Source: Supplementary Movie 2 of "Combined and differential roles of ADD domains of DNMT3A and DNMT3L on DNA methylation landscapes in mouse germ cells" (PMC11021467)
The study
The authors work with mice carrying amino acid substitutions in the ADD domain of DNMT3A, of DNMT3L, or of both. DNMT3A is a DNA methyltransferase and DNMT3L is its catalytically inactive cofactor; their ADD domains bind histone H3 tails unmethylated at lysine 4, and the substitutions reduce this binding. The authors study DNA methylation, fertility and gametes in both sexes.

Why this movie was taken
It is one of four movies of spermatozoa, one per genotype (wild type, each single mutant, double mutant), made to compare the sperm. This one shows spermatozoa from males homozygous for the DNMT3L ADD mutation (D124A) with normal Dnmt3a. The spermatozoa came from the epididymis. It is a single panel with no printed labels; it looks like plain transmitted light, and no fluorescent marker is mentioned. Frame interval, playback speed, magnification and scale are not given. The larger dark mass at upper left is not identified by the paper.

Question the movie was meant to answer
Do spermatozoa of this genotype move, and how does their movement compare with that of the other genotypes?

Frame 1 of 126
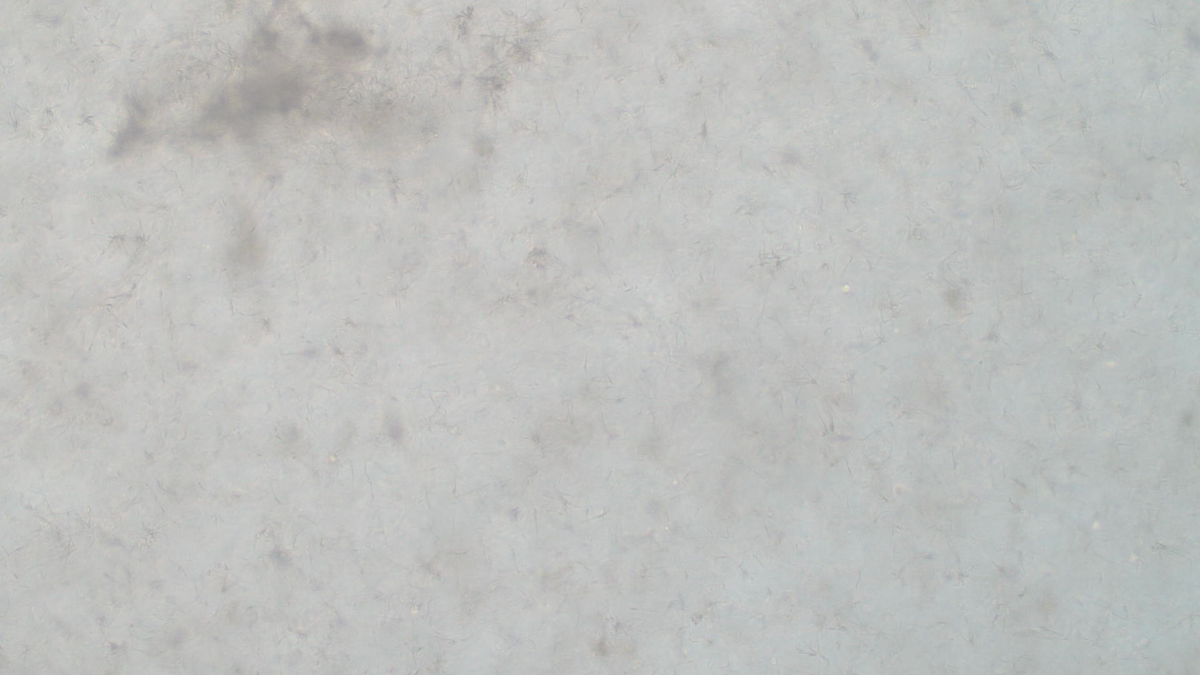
These are mature spermatozoa from the epididymis of males whose DNMT3L carries the D124A substitution, suspended in fluid at high density. Each mouse sperm has a hooked head with compacted DNA, a midpiece packed with mitochondria, and a long flagellum, in which dynein motors slide microtubules to make the bending wave. In mouse sperm generally, motility is acquired in the epididymis and activated on release, when bicarbonate and calcium raise cAMP.

DNMT3L acts mainly much earlier, helping DNMT3A methylate the genome of prospermatogonia around birth. From other work, males lacking DNMT3L have too few germ cells soon after birth, enter meiosis late and fail in it through abnormal chromosome synapsis (PMC2212652). Sperm reaching the epididymis here therefore suggest that weakened ADD binding to H3K4-unmethylated tails leaves enough function to complete spermatogenesis. The movie asks whether these cells also swim.

At the start, thin, often curved threads, probably flagella and whole sperm, lie throughout the field in many orientations, with some gathered into small star-shaped clusters that look like sperm stuck together. Blurred cells above or below focus show that the suspension has depth. The large dark mass may be epididymal tissue or a dense sperm clump. Bent tails fit beating, but immotile sperm can also be bent, so one frame cannot establish motility.

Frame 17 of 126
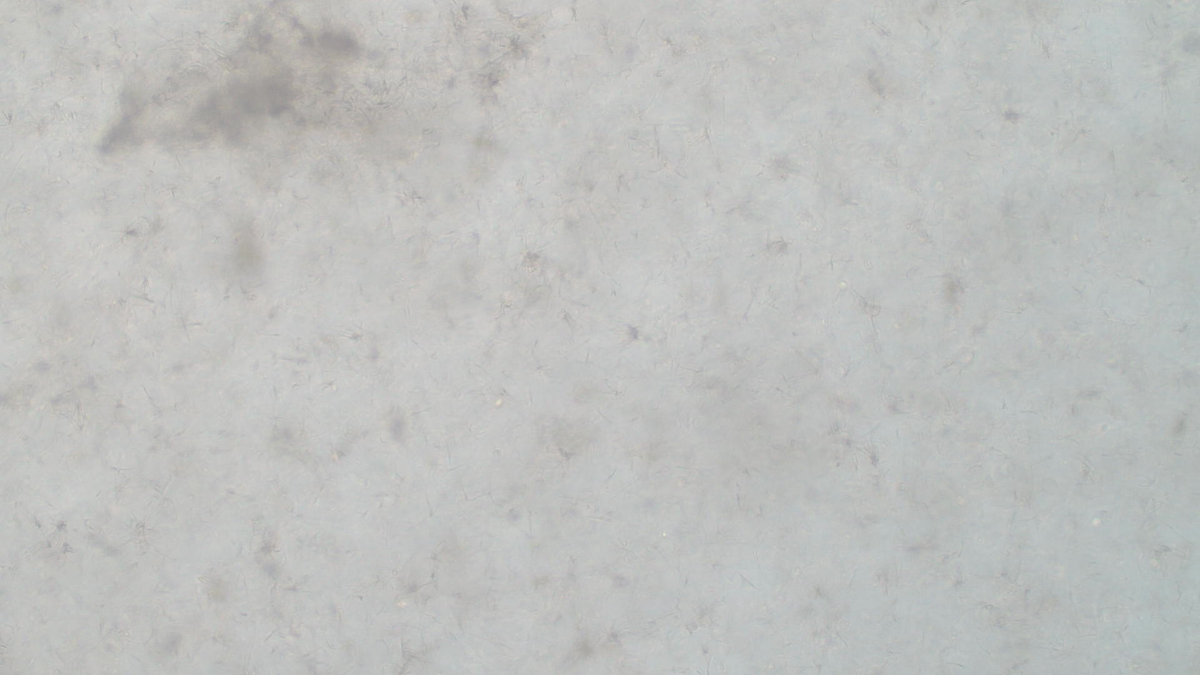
Many of these DNMT3L-mutant sperm are motile. Across the suspension the fine threads shift and turn a little from each frame to the next, and within about five frames few are still in place, while the blurred clump below the dark mass keeps its position. A current would carry neighbours together in one direction, so this uncoordinated reshuffling is better explained by each cell's own flagellum, with dynein, fuelled by ATP, driving the bends. Some change must also come from cells swimming or rolling in and out of focus.

Beating is plainest in two small star-shaped clusters lying side by side next to that clump: fine filaments radiating from their dark centres, as expected of flagella, sweep to new angles in successive frames. The one nearer the clump blurs out of view, probably by leaving focus. The other creeps toward the clump by roughly the width of its own core, so sperm stuck together keep beating without getting far. The dark mass drifts slightly outward, its two ends moving about equally.

The axoneme and its energy supply therefore work in at least many cells. Individual free cells can be followed for only a few frames, so speed, progressive swimming and the motile fraction remain unknown.

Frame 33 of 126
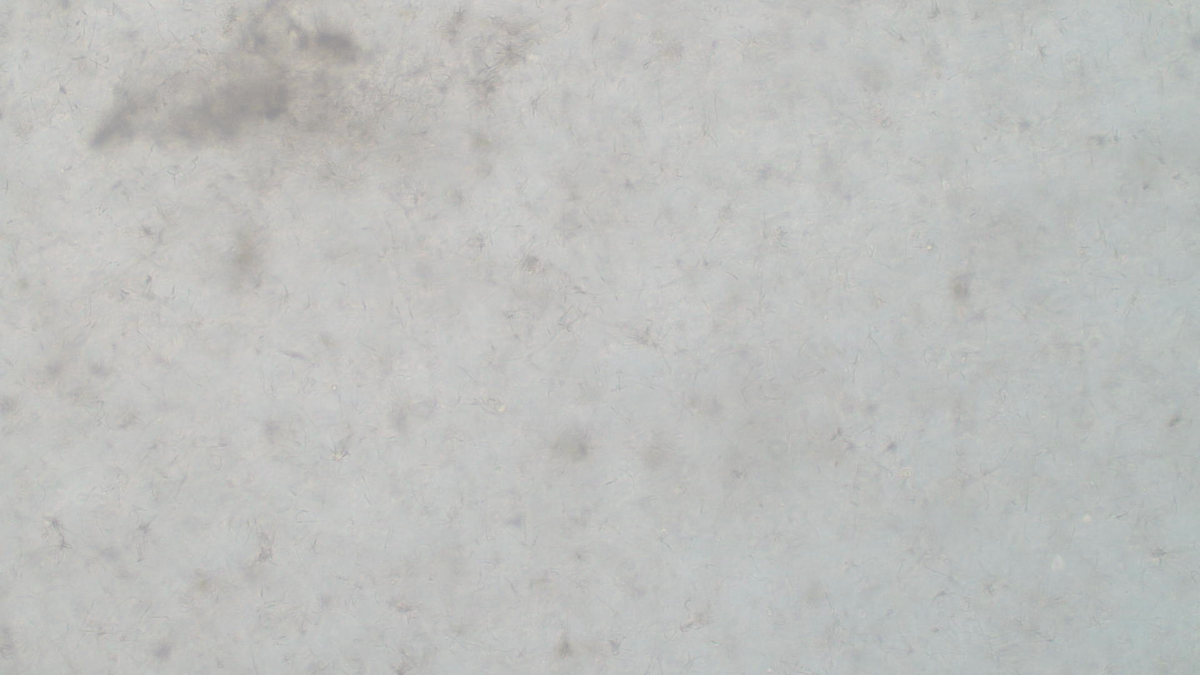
The DNMT3L-mutant sperm keep swimming: the fine threads in the fluid are again rearranged between successive moments, with no sign of slowing, so dynein-driven beating is being sustained over this interval. Aggregated cells behave differently. The small star-shaped cluster beside the blurred clump can be followed throughout; it keeps changing outline but creeps only a short way toward the clump, which itself hardly moves. Sperm stuck together probably push in different directions, so their thrusts largely cancel and leave a small net force, although local flow could also carry the cluster.

The pointed end of the dark mass meanwhile edges the opposite way, outward, as the mass becomes slightly more drawn out. These opposed, slow displacements argue against a single current sweeping the field. Local pushing by sperm or slow spreading of the mass would both fit. Free cells still cannot be matched from moment to moment, so swimming speed and comparison with the other genotypes remain open.

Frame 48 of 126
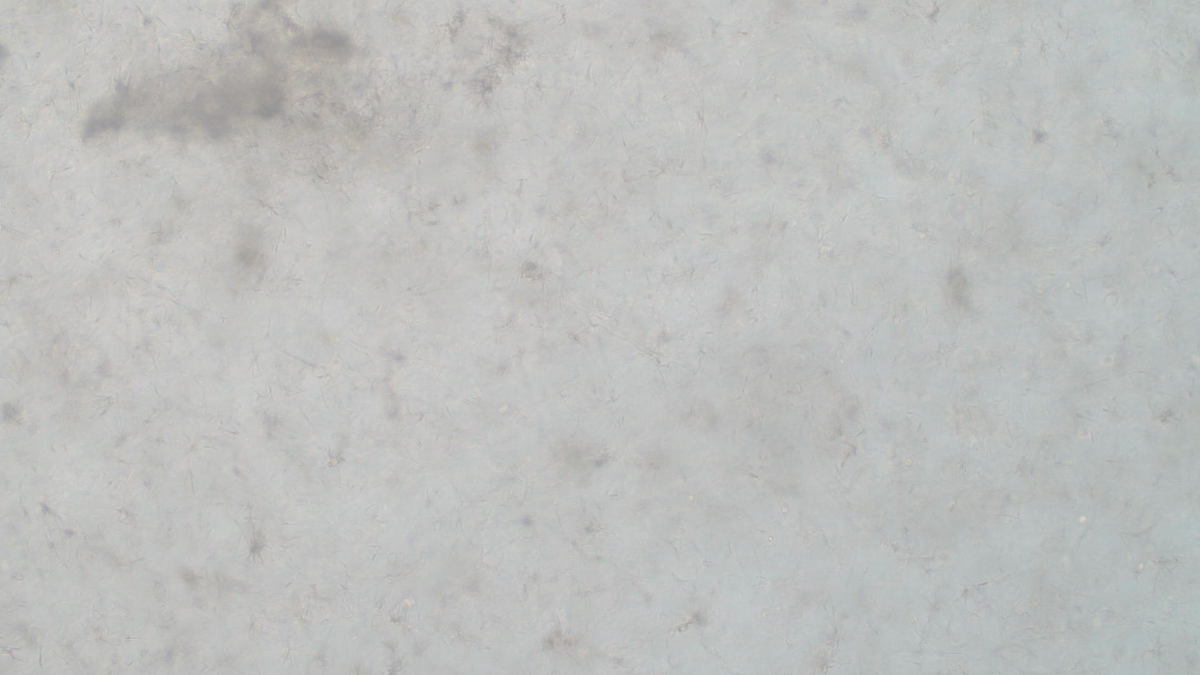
The free DNMT3L-mutant sperm keep swimming at this stage: threads throughout the fluid again change position and angle without moving together, so their axonemes are still being supplied with ATP. The aggregates are more informative now. The star-shaped cluster beside the blurred clump loses its crisp outline early in the interval and ends as a diffuse patch in nearly the same place. Its beating cells have probably tilted or carried it out of focus; loosening of the cluster is also possible. Elsewhere, a clump near the centre of the field becomes paler without clearly growing, while its dark spot shifts outward at its edge, and another clump farther right becomes elongated, so the aggregates change independently.

The dark mass both drifts and deforms: its pointed end creeps outward, rises a little and becomes blunter, while its opposite end moves the same way less than half as far, so the mass is drawn out slightly. A pliable mass pushed by motile sperm, or still releasing them, would behave this way, but no cell can be seen leaving it, and slow relaxation, local flow or tilting remains possible.

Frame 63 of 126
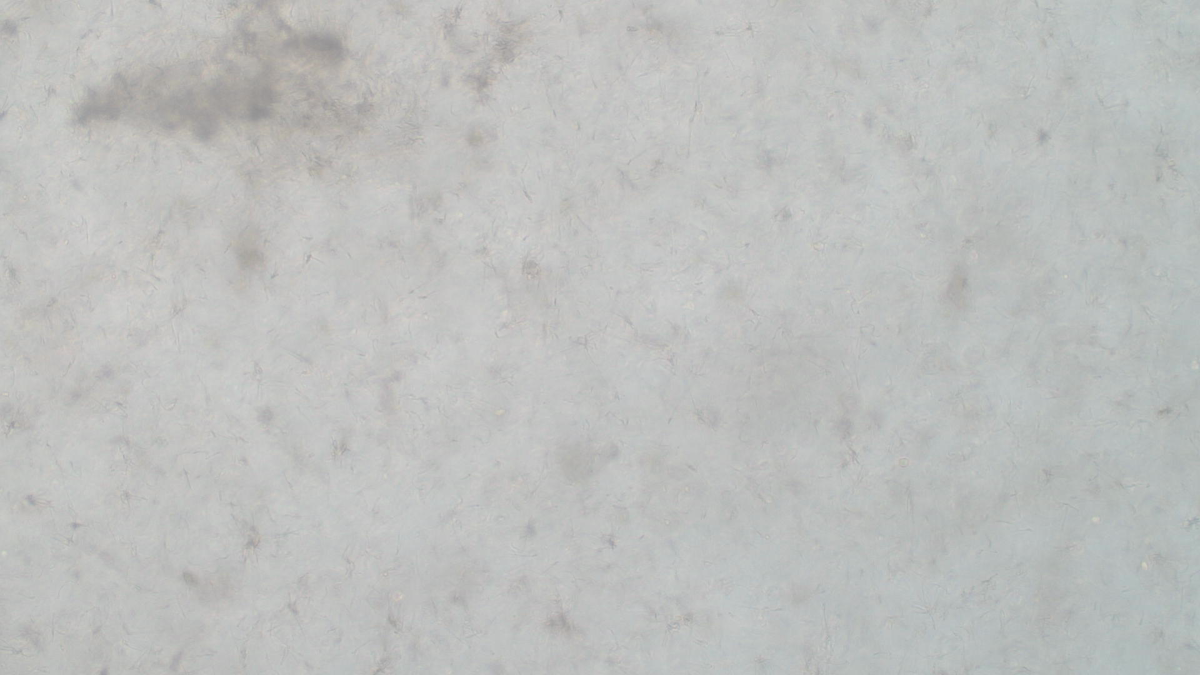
The free DNMT3L-mutant sperm keep beating: fine threads around the dark mass and across the fluid still change place and angle independently, with no sign that their ATP supply is failing. One straight, thread-like object below the blurred clump holds its position and angle throughout, but it is probably a small bundle of sperm and not a single dead cell: thin filaments beside its thicker end change their curve from frame to frame while its straight shaft stays put. Cells held together in this way would spend their beat without travelling. Its fixed place also argues against a current or stage drift producing the movement around it.

The dark mass is still changing shape slowly. Its downturned tip swings upward and outward, and a rounded lobe gradually bulges from its lower edge, while the blurred clump nearby stays put. Uneven deformation supports a soft, pliable mass, probably sperm-laden material being pushed or relaxing, although tilting could contribute and no sperm is seen leaving it. The clump near the centre of the field also becomes more diffuse, through loosening or loss of focus. Progressive swimming still cannot be measured.

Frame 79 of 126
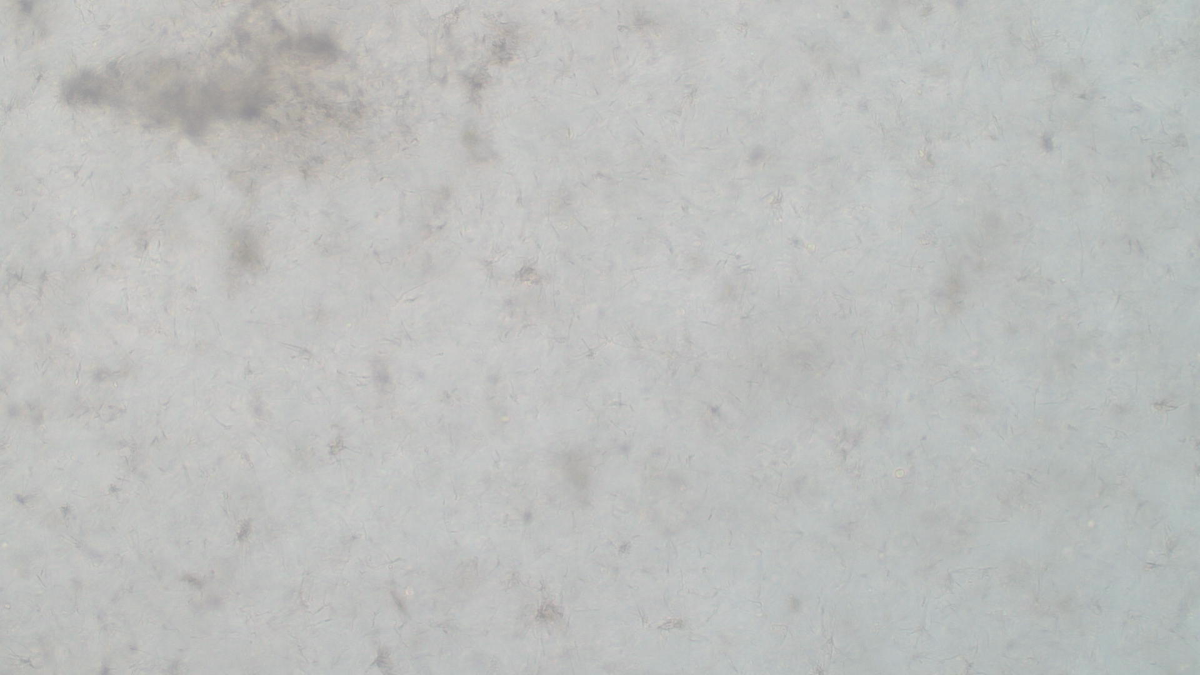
The DNMT3L-mutant sperm are still motile: free threads again rearrange independently between moments, so ATP-powered flagellar beating continues without visible decline.

The dark mass bends and remodels gradually through the interval. Its outward end lifts into a rounded knob joined to the body by a paler, thinner neck, while its lower lobe narrows to a point. The opposite end moves much less, so rigid turning alone would not explain the change. Uneven pushing by sperm in or around soft, cohesive material probably contributes, although relaxation or flow could also reshape it; the knob has not detached and no cell is seen leaving.

Away from the mass, a star-shaped sperm cluster near its side of the field sharpens for several sampled moments, then fades. That is better explained by passage through focus than by assembly and breakup, and it cautions against reading the fading of other clumps as sperm dispersing. The blurred clump below the mass stays put, again arguing against a sweeping current.

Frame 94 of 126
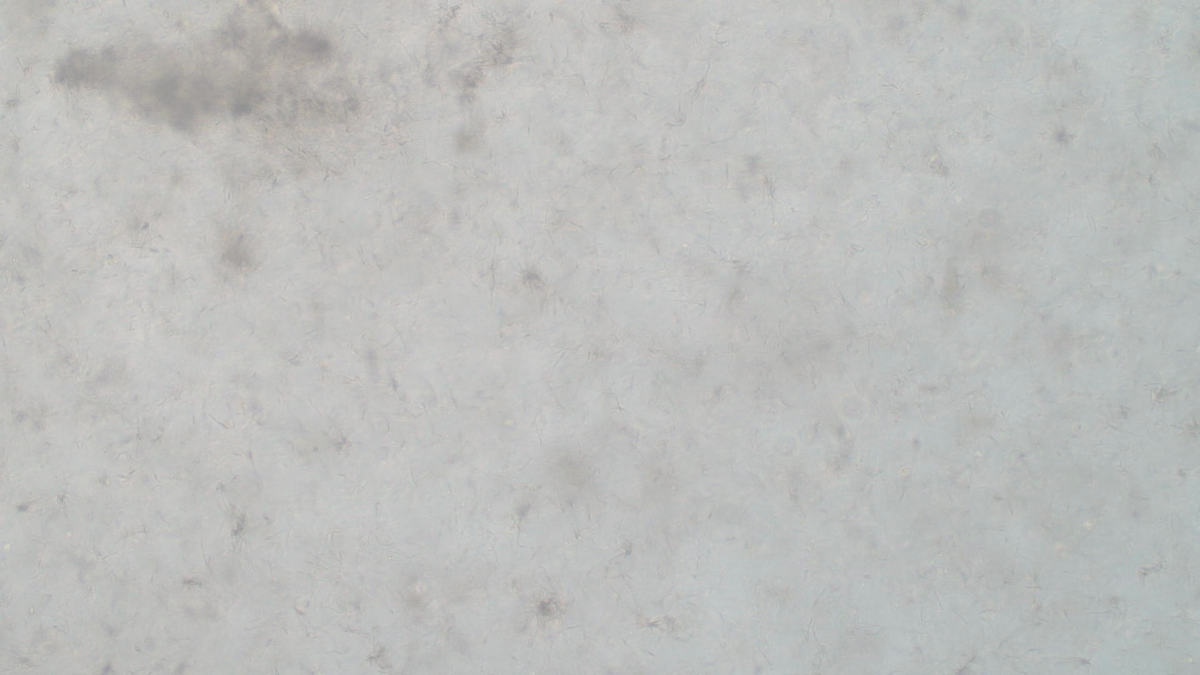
The DNMT3L-mutant sperm continue to beat: fine threads throughout the fluid still change place and angle independently, so their axonemes evidently still have ATP, with no obvious decline in activity.

The dark mass keeps bending. Its outward end rises, while the neck behind the knob stays thin and pale but unbroken, so the knob remains part of the body. Its lower lobe becomes blunter. Gradual, uneven change of this kind still fits soft, cohesive material pushed by sperm, although relaxation or rolling through focus could contribute.

The blurred clump below loses its trailing extension and becomes more compact. It and the mass both creep slightly outward, whereas sperm clusters lower in the field hardly move. Stage drift would shift them all, so a weak local flow, or strands linking the two, is more likely. Neither would explain the disordered movement of the free cells.

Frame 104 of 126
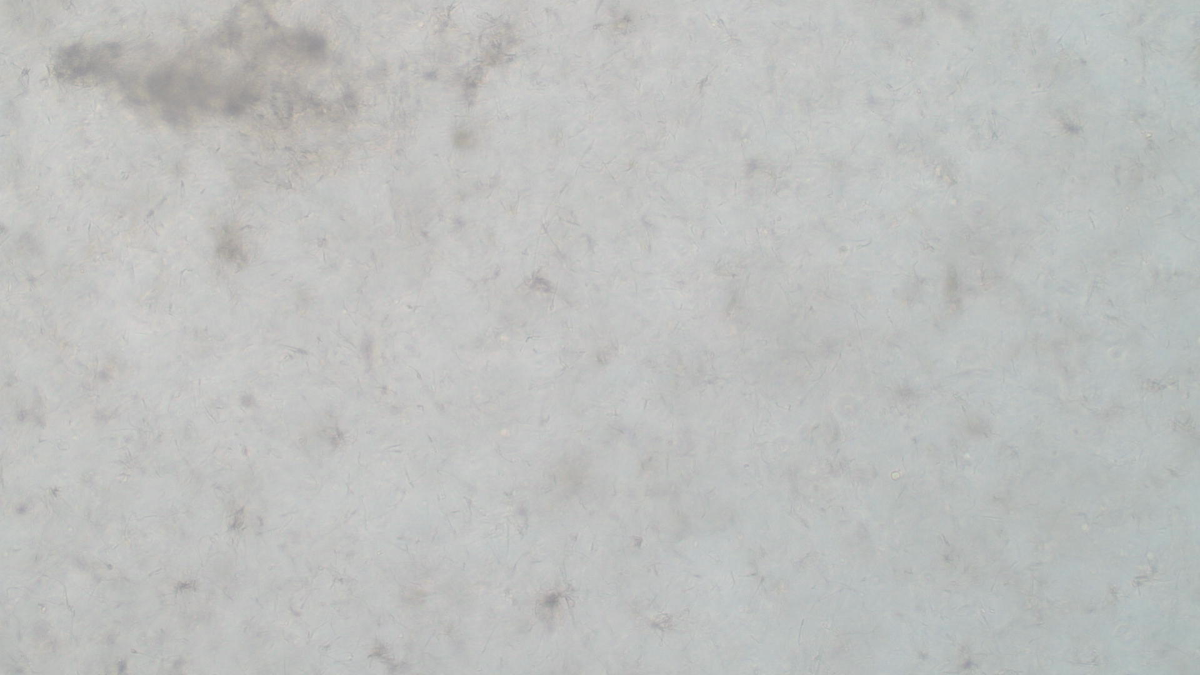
The free DNMT3L-mutant sperm remain motile: fine threads below the dark mass and around the blurred clump still change place and angle independently from moment to moment, so dynein in their axonemes is evidently still being fuelled, with no clear slowing.

Sperm aggregates now move in different directions. The blurred clump creeps a little further outward, away from the centre of the field, while the compact central cluster shifts the opposite way and becomes elongated; a cluster near the lower edge also edges inward, and others barely move. Stage drift or one uniform current cannot explain this. Unequal thrust from beating cells within each cluster probably contributes, though local flows stirred by swimming sperm could do the same.

The dark mass keeps its outward knob, which rises slightly while the neck behind it fills in and darkens, so the knob is not pinching off. The rest of the mass creeps outward toward the knob, which shortens the whole a little. Flexing or rolling of pliable material would fit. Short bristles now show along the knob's outer edge, probably tails of sperm held there. No cell is seen leaving it, and swimming speed still cannot be measured.

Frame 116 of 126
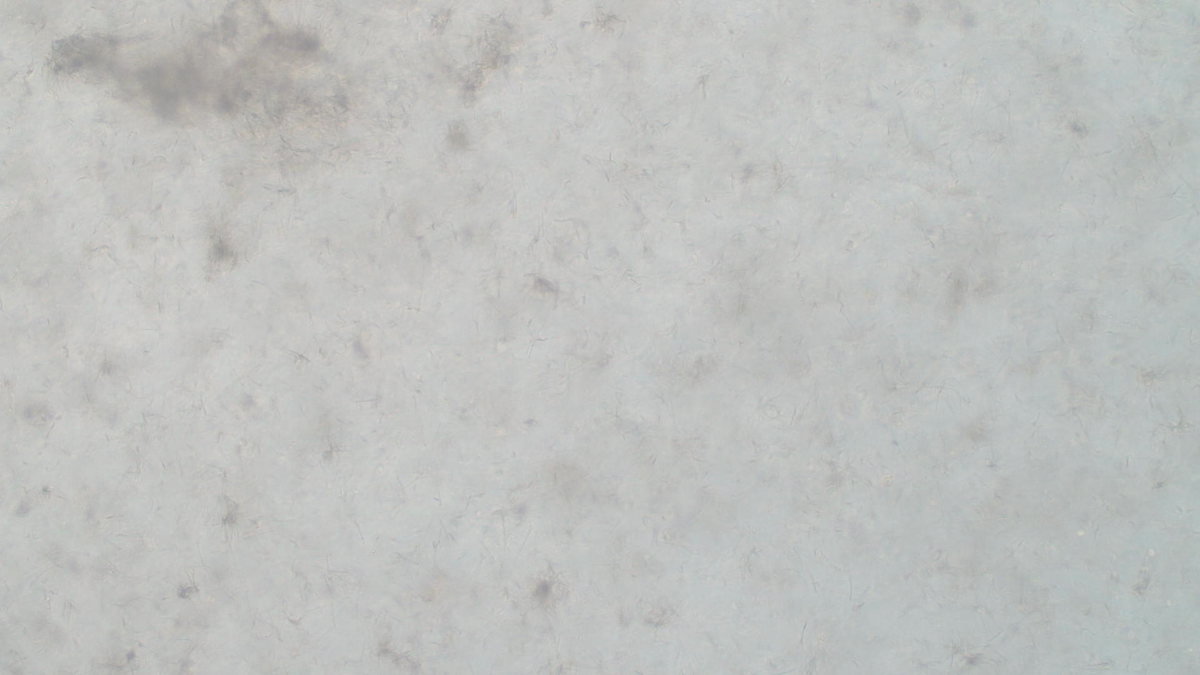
The free DNMT3L-mutant sperm are still beating: fine threads around the blurred clump keep changing place and angle independently, so the axonemes still appear to be supplied with ATP, with no obvious slowing. The straight, thread-like object below the clump again holds its place, but now splays into several filaments that fan out and change angle from frame to frame. It is therefore a small bundle of sperm, probably stuck together, with at least some tails still beating.

The dark mass now gives more evidence of what it contains. Fine threads like those of the free cells stand out along its inner fringe, and the bristles on its outward knob become more distinct and rearrange. Sperm are therefore probably gathered at its surface, although these regions may simply have come into better focus, and threads lying above or below the mass would look similar. The knob edges slightly farther outward and up while staying attached.

The blurred clump creeps outward and becomes narrower, with a denser core and a thready halo, as expected for entangled sperm reorienting together. The central cluster keeps creeping the opposite way, again arguing against stage drift.

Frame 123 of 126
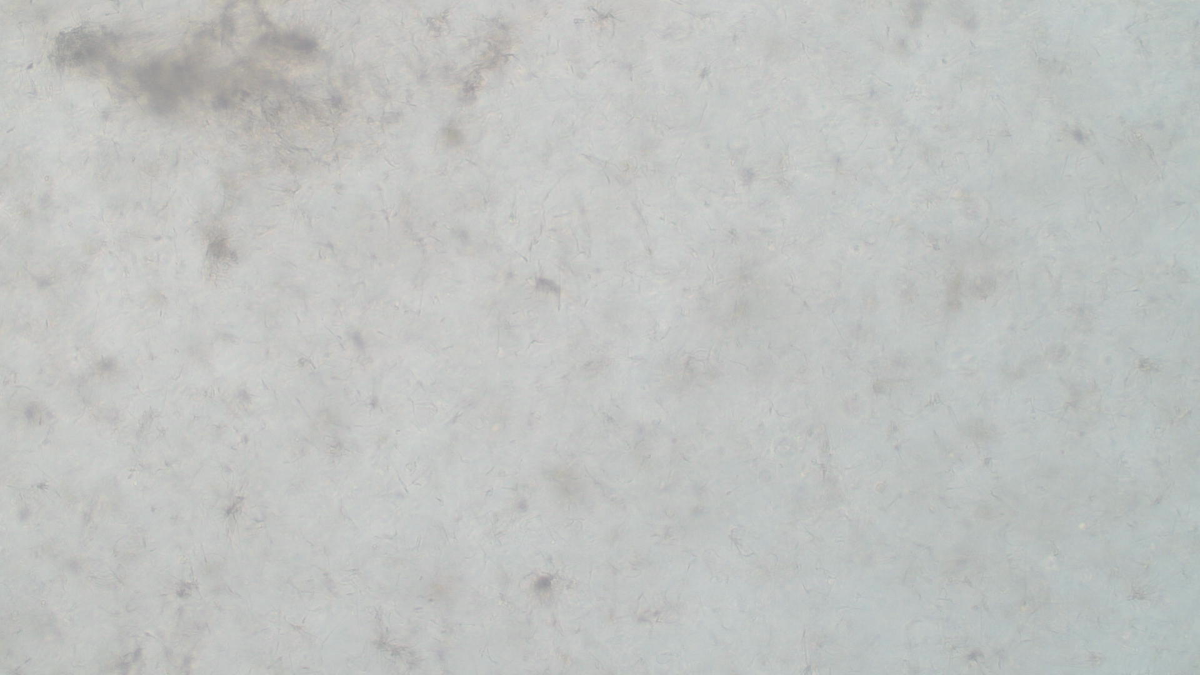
The DNMT3L-mutant sperm are still motile as the movie nears its end: free threads throughout the fluid keep changing place and angle independently, so ATP-driven beating has lasted through the recording without obvious decline.

The blurred clump has stopped creeping outward. Its core stays in place while its halo changes from moment to moment, spreading into a looser, bristly outline, as expected when entangled sperm beat against one another and their thrusts largely cancel. Small focus changes could add to this. Threads along the inner fringe of the dark mass also rearrange while its body holds its shape, which supports motile sperm at or near its surface. The attached knob rises slightly and broadens, but nothing separates from it.

Weakened DNMT3L ADD binding therefore does not abolish sperm motility. Whether these cells match wild type in speed, progressive swimming or motile fraction, or can fertilise, cannot be judged from this movie alone.

